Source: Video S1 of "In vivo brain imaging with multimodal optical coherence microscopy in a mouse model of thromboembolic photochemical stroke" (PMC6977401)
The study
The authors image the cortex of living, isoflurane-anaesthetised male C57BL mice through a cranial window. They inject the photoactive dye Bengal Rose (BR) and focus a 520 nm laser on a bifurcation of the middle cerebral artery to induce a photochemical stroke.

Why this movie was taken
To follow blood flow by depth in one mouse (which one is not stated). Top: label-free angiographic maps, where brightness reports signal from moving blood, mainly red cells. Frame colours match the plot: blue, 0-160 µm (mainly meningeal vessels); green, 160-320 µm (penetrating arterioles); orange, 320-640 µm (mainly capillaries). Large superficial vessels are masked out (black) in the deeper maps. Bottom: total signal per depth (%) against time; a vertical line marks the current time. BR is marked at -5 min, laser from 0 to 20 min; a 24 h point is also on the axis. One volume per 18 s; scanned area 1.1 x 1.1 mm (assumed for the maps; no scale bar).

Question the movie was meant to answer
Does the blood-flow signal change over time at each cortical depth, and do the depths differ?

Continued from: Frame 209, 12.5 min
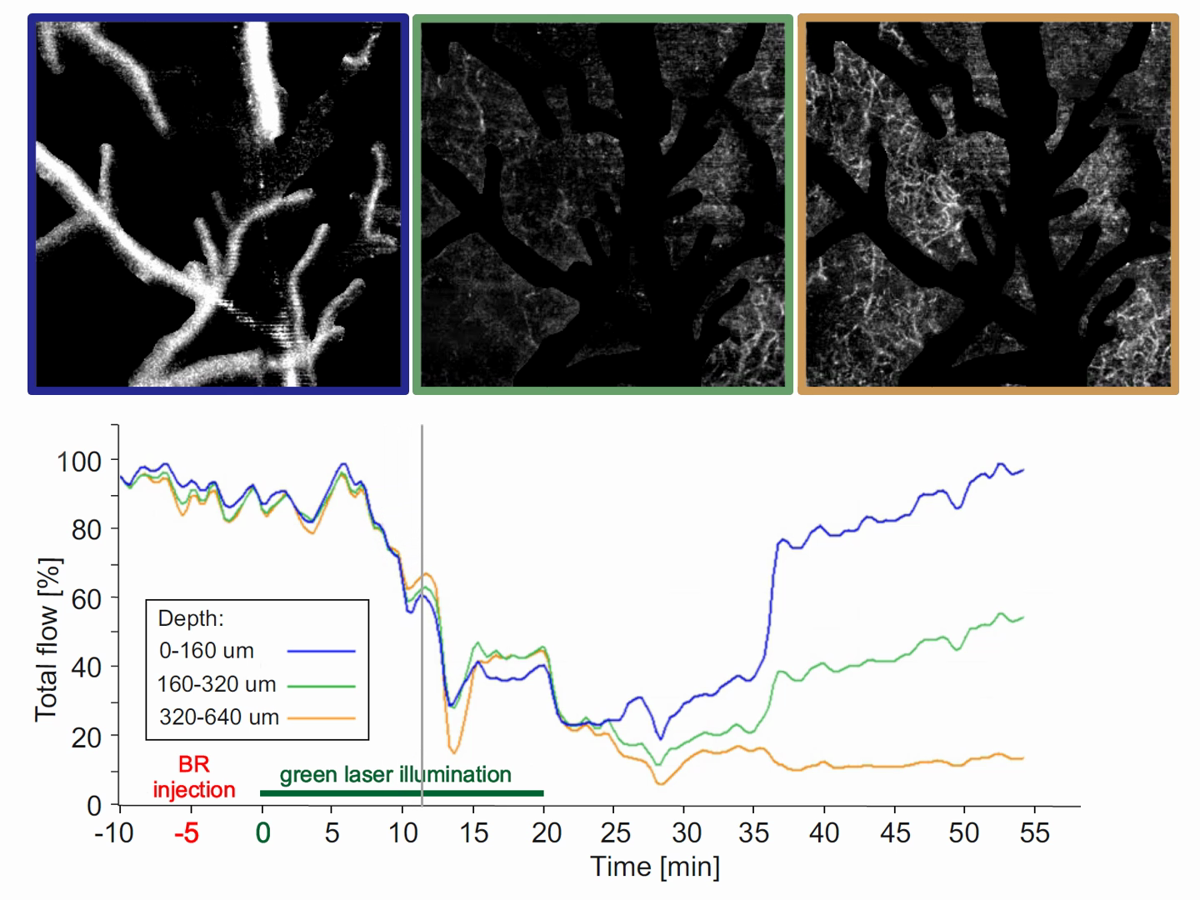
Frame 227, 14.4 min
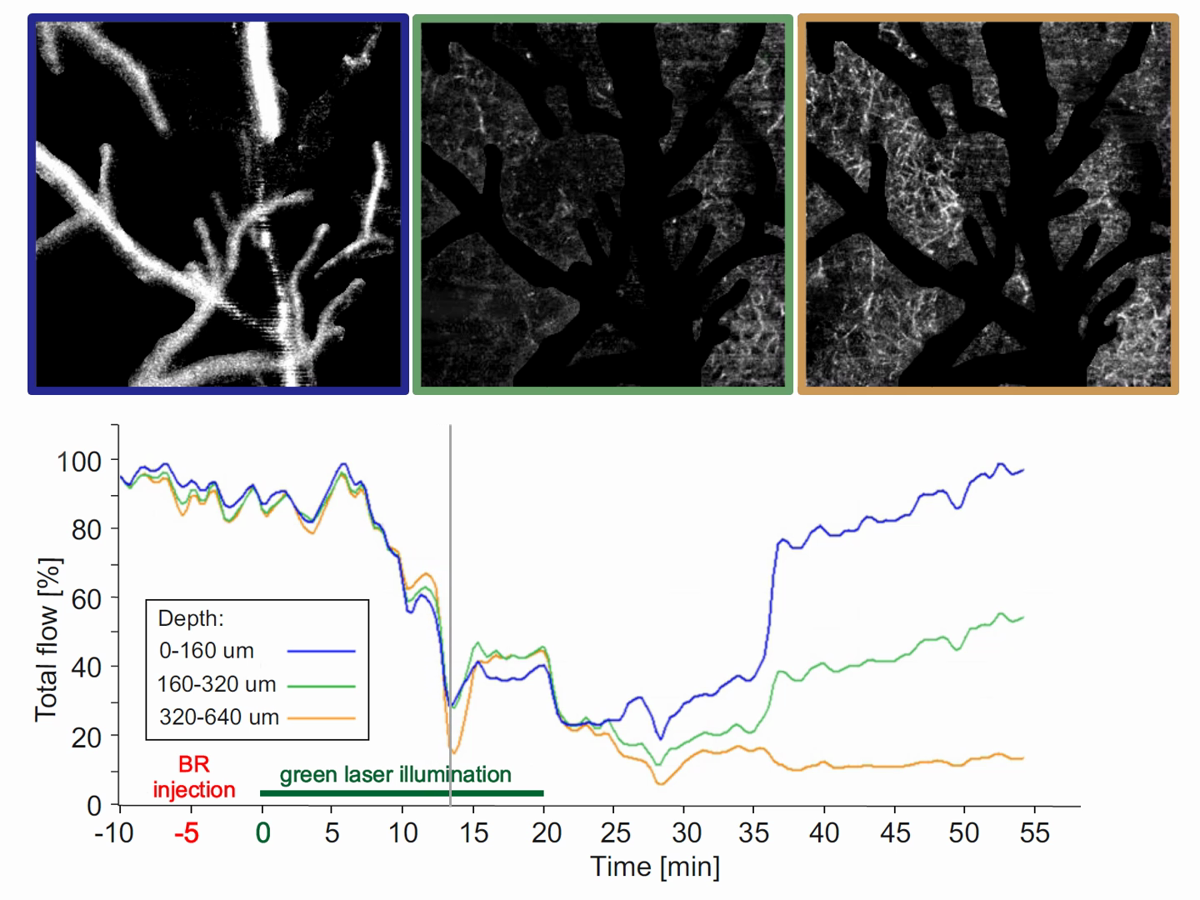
The main trunk reopens for about a minute, then fails again at the same place. On the plot's clock, a striped thread passes the stump near 11.8 min, fills the trunk down to its lower branches by 12.1 min, holds until about 13.1 min, then collapses to a broken thread by 13.4 min. This second cycle supports an unstable platelet plug that yields and re-forms under continuing illumination. The thread leaves along one side of the stump, so a mural clot with a narrow residual lumen is likely; added spasm is possible.

The right-hand branch regains a striped link, fades even while the trunk is full, then refills separately from the trunk, probably from a distal collateral. Near 13.2 min the upper-left link also returns for one volume as a thin, winding path, then is lost again, so it too is blocked reversibly. Capillaries of the central bed brighten slightly with trunk reopening and dim as it closes: their dip appears one volume earlier only because the deeper maps run one volume ahead of the meningeal map.

Totals fall to about 29%, and to about 17% in the capillary layer. The persisting capillary mesh does not match this steep drop because the plot runs about 0.75 min ahead of the maps.

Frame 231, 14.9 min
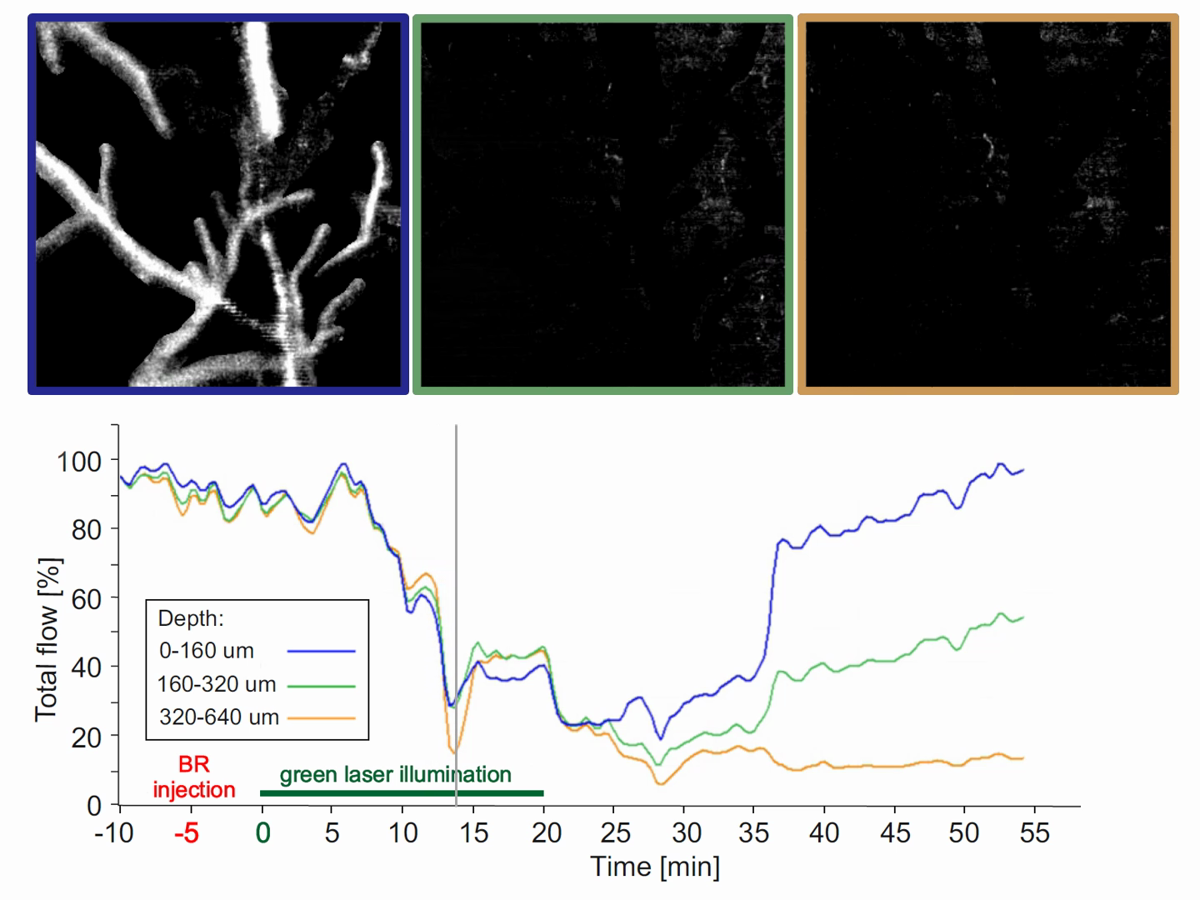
The cortex abruptly loses nearly all detectable flow below the meninges. By about 13.8 min on the plot's clock, both deeper maps are nearly dark: the left capillary bed, still at about three quarters of baseline one volume earlier, is almost gone. Only a short segment near the trunk and a faint patch to its right persist.

The trunk plug cannot explain this alone, because the left bed kept more than half its signal through two earlier trunk closures. Whether the surface arteries fail too cannot be judged yet: the meningeal map trails the deeper ones by one volume, so the full left branch shown here belongs to the moment before. Arterioles may have constricted together, perhaps during a spreading depolarisation, which in ischaemic cortex elsewhere can carry a wave of vasoconstriction with it (PMC9259535). A brief fall in blood pressure is the main alternative. Tissue swelling, motion or signal loss at depth could also darken both maps, so capillary arrest is not proven.

The capillary total is near its trough, about 15-20%, having led the maps here by roughly half a minute or more.

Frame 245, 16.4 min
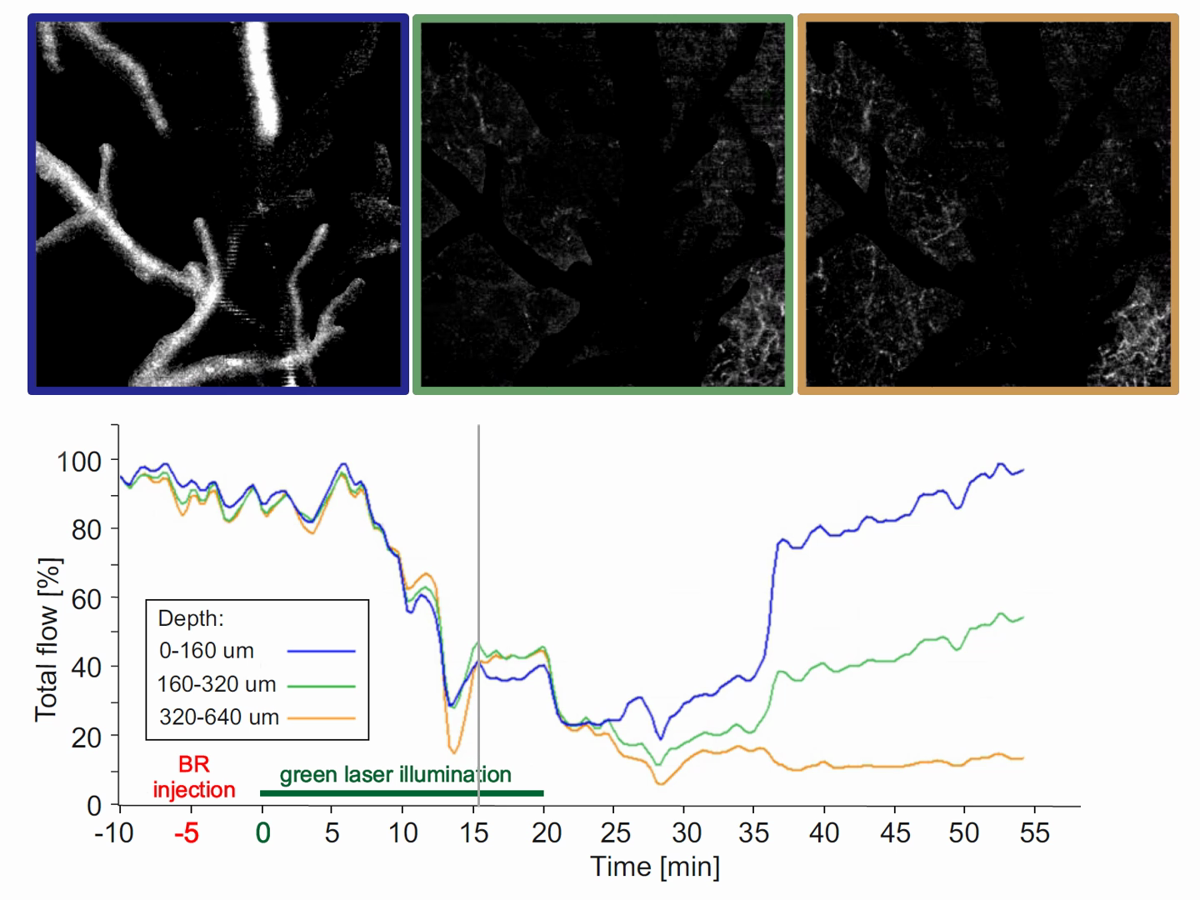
The cortex regains capillary flow in patches, while the clotted centre loses more of its supply. The left branch turns out to have failed together with the capillaries: by about 14.1 min on the plot's clock, in the volume that matches the deep darkening, it is nearly empty before its fork, and the right-hand branch is lost. A striped, weak stream still joins its lower arm to the twig across the former trunk. The trunk stump stays full. The left branch refills with pulsing signal by about 14.5 min and is full by about 15 min; the right-hand branch and trunk middle stay nearly empty, and the twig empties as the branch refills.

Capillaries return first in the lower-right corner, one volume after the darkening, then in the left bed after its branch refills. Joint failure of surface and deep vessels with a full stump and regional recovery fits a wave of arterial constriction, possibly after a spreading depolarisation, better than uniform signal loss or a general pressure collapse. In the paper's camera recording of photochemical stroke, waves of pallor likewise sweep the cortex while surface arteries narrow and recover. A dislodged clot could also explain the left branch.

Tissue around the failed trunk remains poorly perfused, probably the ischaemic core. Totals recover to about 41-47%.

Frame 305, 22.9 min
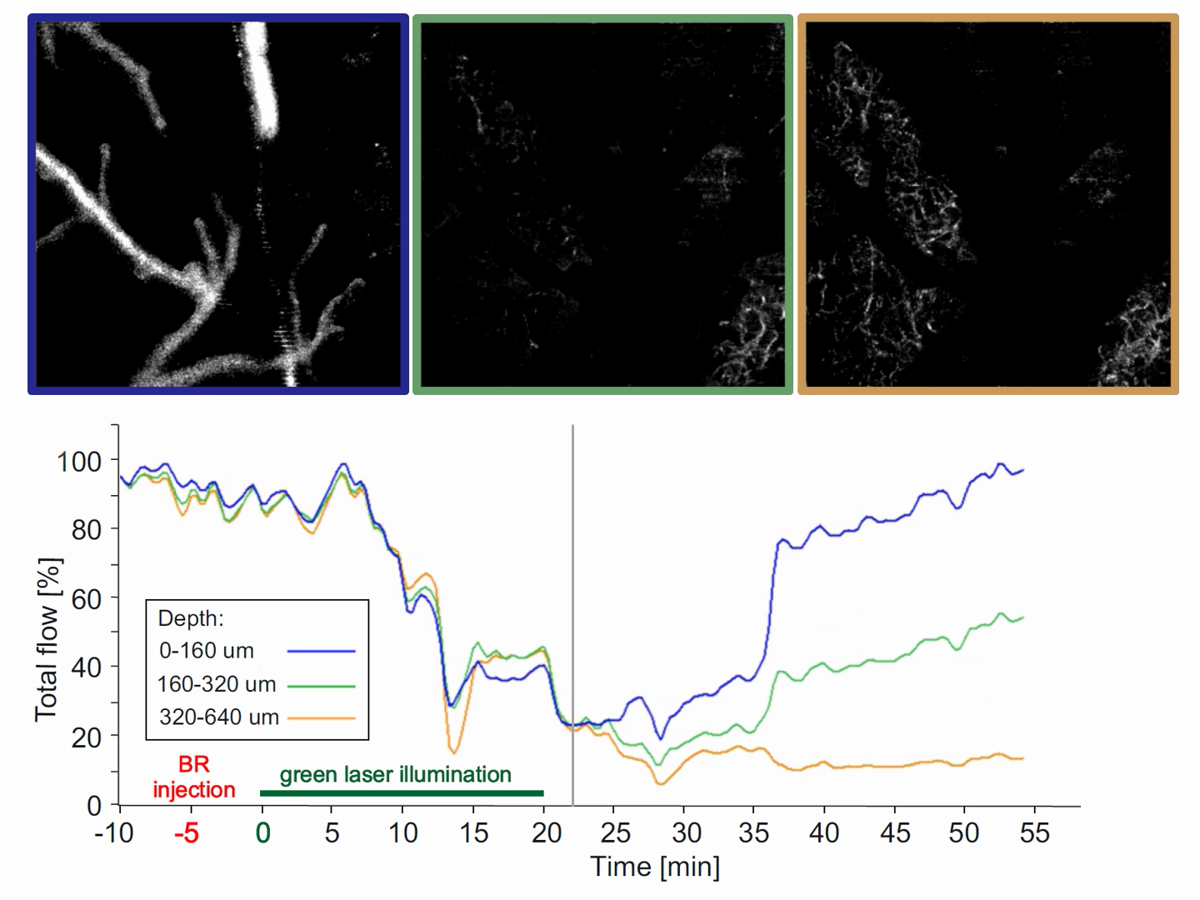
The cortex first holds a partial supply, then loses flow signal at all depths soon after the laser stops. Until about 21 min on the plot's clock, the left branch stays full and its capillaries refill to nearly half of baseline. A twig from its fork again crosses the failed trunk, while only a broken thread passes the stump. Tissue around the trunk stays dark, so this route has not rescued the probable ischaemic core.

Near 21.2 min, capillary signal roughly halves in every bed within one volume, and in the matching meningeal volume the crossing twig disappears and smaller branches weaken. A short column fills the lower trunk at that moment and is gone within half a minute, perhaps red cells pushed past a shifting plug. The plot falls from about 40-45% to 23%, roughly 0.75 min ahead of the maps.

Continued platelet plugging, constriction or lower perfusion pressure could each contribute; damaged endothelium can keep recruiting platelets after illumination ends. Light itself dilates arterioles in mice without any dye (PMC5290324), so loss of that dilation when the laser stops could add to so sudden a fall. Haze between vessels vanishes too, so reduced motion or signal sensitivity may exaggerate the loss.

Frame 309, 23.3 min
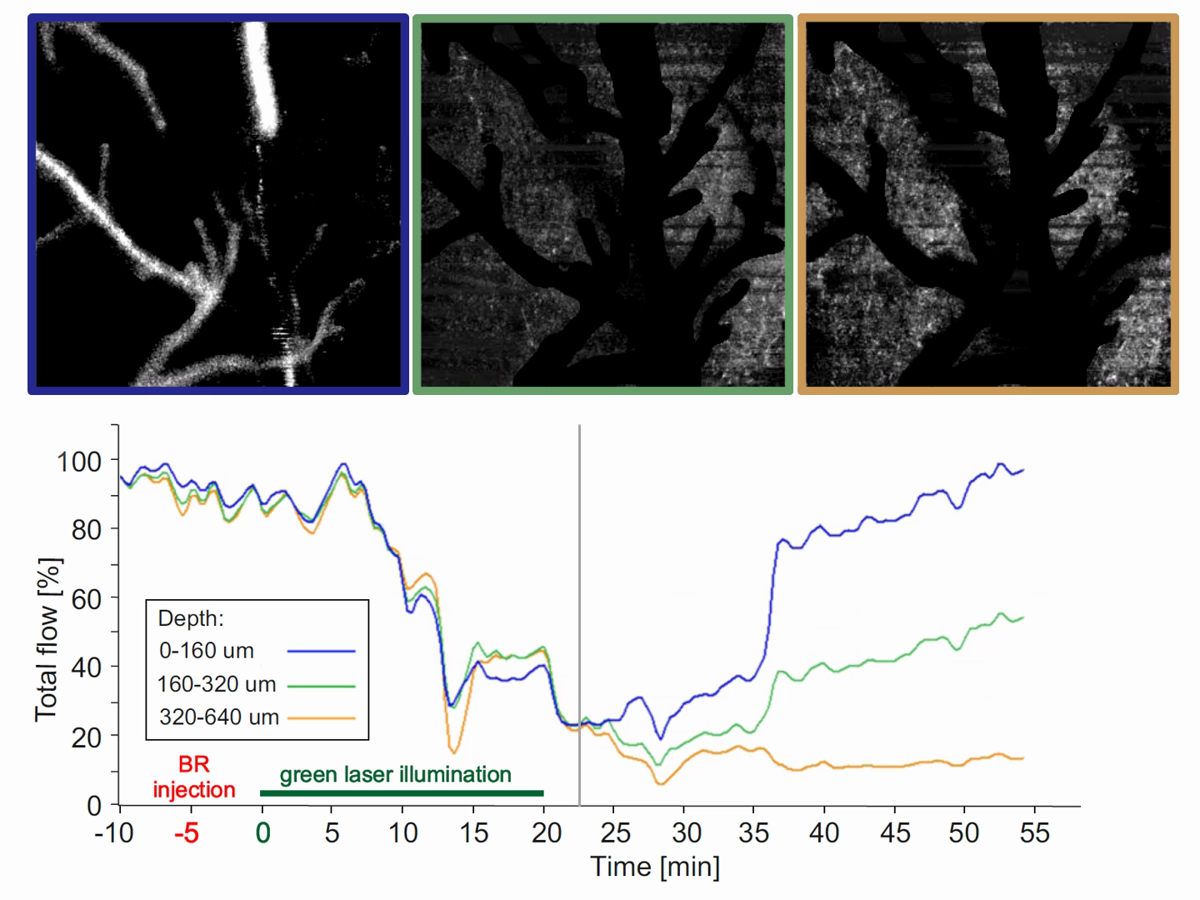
The cortex most likely moves here rather than reperfusing. Within one volume, near 22.6 min on the plot's clock, neuropil brightens across both deeper maps, with horizontal streaks, while the fine capillary segments seen one volume earlier sink into the haze. Reopened capillaries should stand out as branching lines, and totals stay near 23% at all depths. A breath, altered anaesthetic depth or handling could cause this. Some capillary flow probably persists under the haze, but these maps cannot now show how much.

The meningeal vessels, still shown as they were one volume earlier, had given no sign of recovery. The left branch stays filled and the trunk stump is still abrupt, with only a broken thread beyond it, while the twigs at the left fork and on the lower trunk stay dim. Weak collateral flow, from platelet plugging or constriction, is likely.

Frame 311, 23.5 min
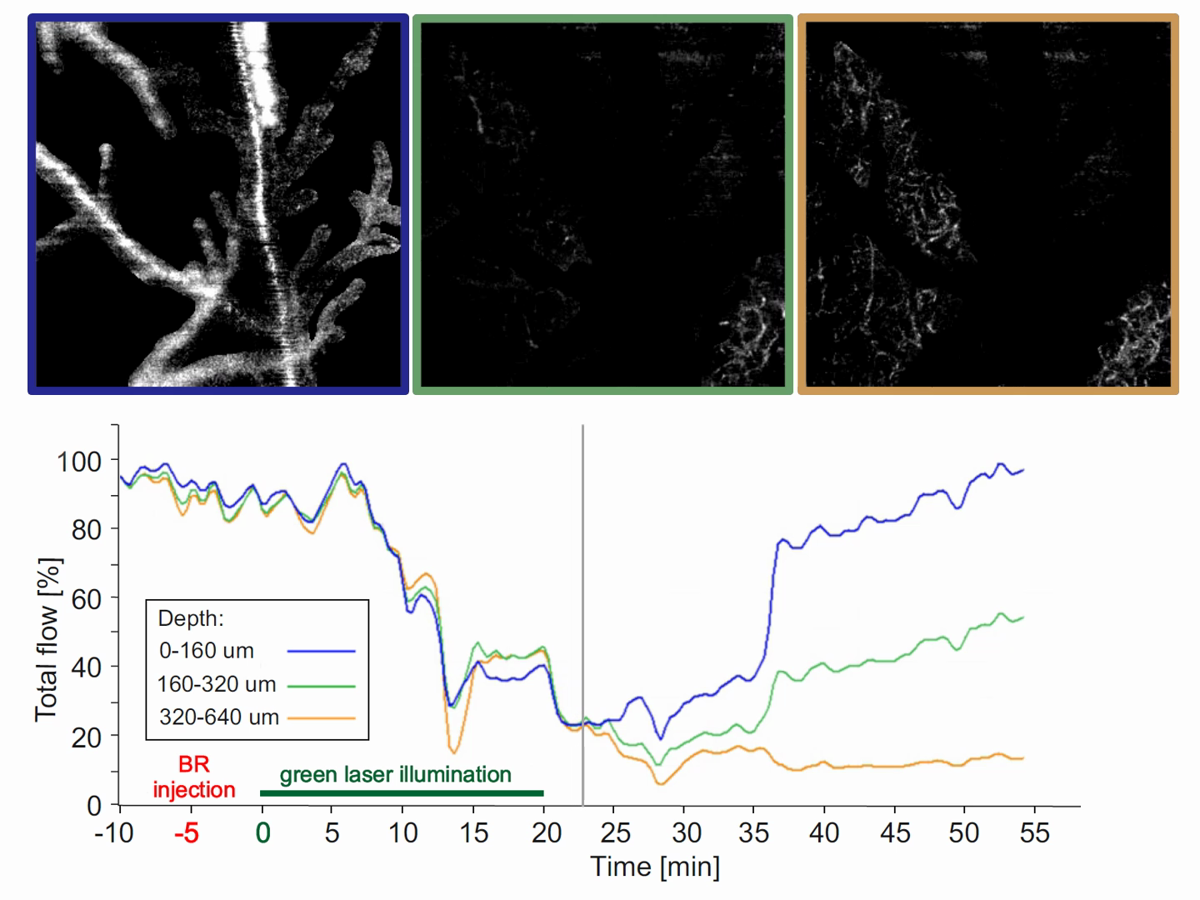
The movement now reaches the meningeal map, so the sudden return of vessels there is probably not reperfusion. On the plot's clock, near 22.8 min, the broken thread in the failed trunk becomes bright, striped and continuous, and the right-hand, upper-right and twig branches reappear as dim, grainy signal, all within one volume. The meningeal map trails the deeper ones by one volume, so this is the same moment that filled both deeper maps with haze: tissue shaken within the vessel mask lights up every masked path, flowing or not. The thread is brighter than the other paths, so some stream along the residual lumen is possible, but this volume cannot prove it.

Below, the haze vanishes as abruptly as it came, supporting movement over reperfusion. Capillary segments reappear in the left bed, mainly in the deepest map, and in the lower-right corner at both depths. Tissue beside the trunk stays nearly dark: its feeders or capillaries may be plugged or constricted. Totals remain near 23%, with no measurable gain.

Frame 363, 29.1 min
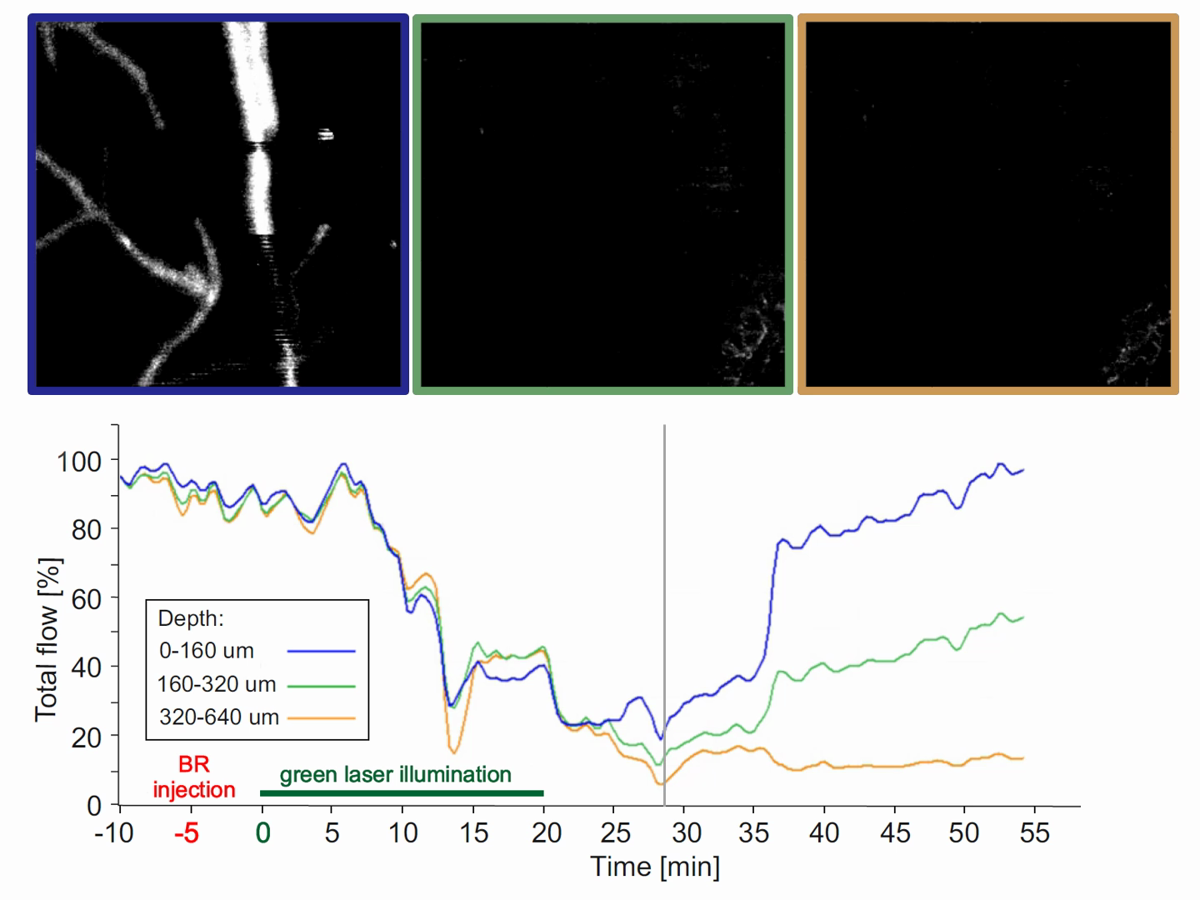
The main trunk reopens and fails repeatedly, but the capillary bed does not follow. On the plot's clock, the grainy side branches vanish with the next volume, as expected of movement. A striped thread then re-forms in the trunk, widening until most of the trunk and its right-hand branch fill by about 26.7 min. That branch empties by 27.1 min and refills at 27.7 min; both it and the lower trunk fail by 28.0 min, and the trunk alone is full again at 28.4 min. By 28.6 min its column ends abruptly partway down and is pinched at the old stump. Such cycling suggests a plug that gives way, lodges downstream and re-forms, though local spasm is possible.

Capillaries in the left bed thin steadily, then at 28.4 min every bed, including the lower-right corner, falls to about 0-2% of baseline within one volume. The left branch narrows and dims in the matching meningeal volume. This repeats the sudden joint failure near 13.9 min; with the trunk column above still full, another wave of constriction fits better than a pressure collapse.

Meningeal total rises to about 31%, then drops to 19%, while capillary total falls to about 6%. Plugged or constricted capillaries, or swelling, could cause such no-reflow; weaker sensitivity at depth may exaggerate it.

